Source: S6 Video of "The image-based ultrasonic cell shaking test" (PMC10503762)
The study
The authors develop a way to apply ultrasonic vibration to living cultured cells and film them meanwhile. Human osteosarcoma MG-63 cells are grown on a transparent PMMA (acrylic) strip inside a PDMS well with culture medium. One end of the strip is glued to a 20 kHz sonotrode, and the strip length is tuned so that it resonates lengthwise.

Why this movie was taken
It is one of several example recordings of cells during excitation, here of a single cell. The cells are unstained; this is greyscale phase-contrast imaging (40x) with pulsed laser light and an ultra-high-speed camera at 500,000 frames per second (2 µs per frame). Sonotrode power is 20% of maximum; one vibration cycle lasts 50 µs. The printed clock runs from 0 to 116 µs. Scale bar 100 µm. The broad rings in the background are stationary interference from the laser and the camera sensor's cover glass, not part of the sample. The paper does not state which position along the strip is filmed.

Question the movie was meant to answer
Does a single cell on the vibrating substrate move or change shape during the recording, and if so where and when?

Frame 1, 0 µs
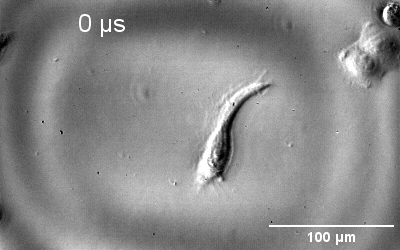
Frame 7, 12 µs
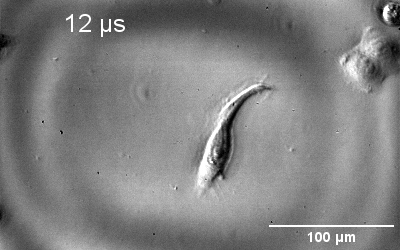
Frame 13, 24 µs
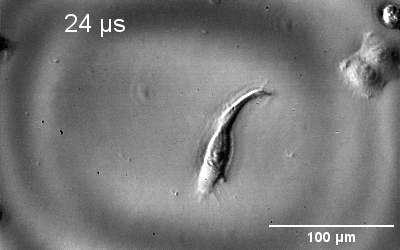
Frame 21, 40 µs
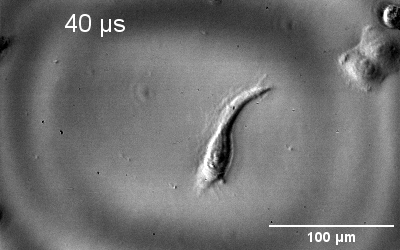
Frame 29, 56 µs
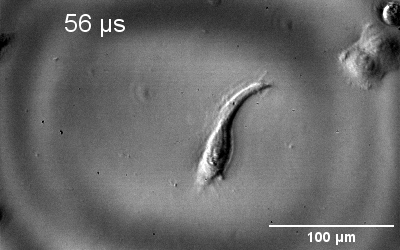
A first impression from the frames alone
Cell body oscillates at under half the strip's amplitude and about a quarter cycle late, so cell and substrate move oppositely for part of each stroke. Frames: the spikes, tip fibres and pale specks travel about 8 µm peak to peak. The granules and body travel about 3.6-4 µm and turn 9-12 µs after the strip. The pattern repeats over two-plus cycles. Knowledge: a purely viscous Stokes layer that cuts amplitude to about 0.44 would lag only about 6-7 µs. Inference: viscous entrainment alone does not fit the pair of values, so cell mass and elasticity probably contribute. The cell would then be a damped oscillator driven from its base, not a passenger on the plastic.

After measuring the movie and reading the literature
Isolated cell body lags its shaking floor
When the plastic under one isolated cell is shaken 20,000 times a second, the thick cell body moves less than half as far and about a quarter of a cycle late, later than nearby debris carried by the fluid; the source paper already plots such a lag in another cell.

What cannot be tested comes first. The cause of the lag needs cell height, contact area and a perturbation such as fixation, and this recording has none. What is seen is firm for one cell. In S6, three bare-field specks agree on a strip stroke of about 8.1 um peak to peak at 20.0 kHz, while granules in the body swing 3.3-3.7 um and arrive 11.6-12.8 us late. A region chosen by position gives 0.45 and 11.7 us. Body and strip move oppositely in 24-35 of 59 frames. Granules, rim and spur agree with little second harmonic, so relief shading is not the cause.

The frames contain a fluid reference. Five of five cleanly tracked slow specks lie within 1.1 us of the viscous boundary-layer rule. At the same amplitude ratio the body is about 5 us later. The claim that fluid alone does not carry this body is supported. The claim that elasticity contributes is weaker: under a water load the granules prefer some elasticity, but the spur can be fitted by viscosity and mass alone. Fitted values, 20-200 Pa and 0.2-5.3 mPa s, hinge on an unmeasured height and a one-dimensional model. They overlap pedestal-resonator values near 32 kHz but sit far below moduli of 4-6 kPa reported at 30 kHz, which in a bonded layer would not attenuate. Sparse or compliant anchoring remains open.

The pattern is not general. On whole-cell medians, 6 of 11 testable non-cluster cells move under 0.8 of the strip and lag at least 2 us beyond the fluid rule; only 2 of 11 match the headline pair. S4's central cell falls close to the fluid line, four cells or cell parts in S1 and S5 nearly follow the strip or, when rounded, lag less than fluid. Four of four clusters or sheets follow the strip. S2 is not a test, because its reference was the cell itself, and S4 and S5 references also include cells. Some specks in other movies miss the fluid rule, so the gauge is shown for S6 only.

The main point is already in the source paper: Fig 18 plots a smaller, late single-cell body in S1, and the text names mass, inertia and missing neighbours. A base-driven viscoelastic cell model is also published. What remains new is the S6 measurement and the same-frame speck comparison. The finding is real and well measured in this cell, but largely known.

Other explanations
1. Pure Stokes carriage. For: fits clean S6 specks and the round object. Against: predicts 6.4 us at 0.45, measured 11.7. Under 5% for this body; not excluded for S4 centre (0.52/5.7 vs 5.2).
2. Viscous-only layer of finite height, no elasticity. For: a free-topped layer reaches about 0.47/12 us (curve), so 'not Stokes' does not imply elasticity; under water it fits the spur (misfit 0.015 at 12 um). Against: granule misfit 0.087 or more up to 12 um, versus 0.008-0.039 with elasticity. About 20-25%.
3. Compliant or sparse anchoring, or a body suspended between ends. For: published moduli plus full bonding do not give this attenuation. Against: a rigid slab over a water gap fits poorly (0.17); a soft suspended body was not modelled. About 25%; overlaps the best reading.
4. Shading, focus or strip bending. For: edge relief changes each cycle; the authors admit possible bending. Against: granules and rim agree, second harmonic 1-2%, specks and cluster lack the lag. About 5%.

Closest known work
Nearest: PMC10503762 (source, opened): same effect and inertial idea in S1, Fig 18. Left as new: the S6 numbers and the same-frame speck comparison.
PMC6481704 (opened at passages): HT-29 cells on pedestals at ~32 kHz, Kelvin-Voigt base-coupled mass; same concept and similar values; differs in vertical, nanometre motion.
PMC11040383 (opened at passages): amplitude and phase maps of adherent cells at 30 and 45 kHz, moduli 4.4-6.3 kPa; driven by fluid shear, not a moving floor.
PMC10209042 (opened at passages): HeLa cytoplasm rheology to 10 kHz; no cell shaking.
PMC8157064 (opened at passages): theory of soft layers on oscillating surfaces; no body-lag imaging in passages read.
PMC7393350 (not opened, abstract only): related pedestal measurements.

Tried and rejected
Rejected: shading only; Stokes carriage of the S6 body; rigid slab over water; viscous-only layer for granules up to 12 um, though adequate for the spur. Withdrawn: an earlier repeat table that used each cell's most-lagging 40% of patches, since selecting on lag inflates the excess; S2 as a negative case, since its reference is the cell itself. Speck results against a universal fluid gauge: S2 0.39/5.6 (predicted 7.5), 0.17/7.8 (13.9), 0.21/10.5 (12.5), possibly from its bad reference; S1 0.16/10.0 (14.7); S7 scratch edge 19-23 us versus 8-17; S4 0.09/17.4 (19.5). Agreeing: S1 0.15/15.8 (15.3), S7 0.24/11.0 (11.3), S4 0.17/13.1 (14.3). Three static image marks gave near-zero amplitude. First grid run gave no output. S3 and S8 unopened.

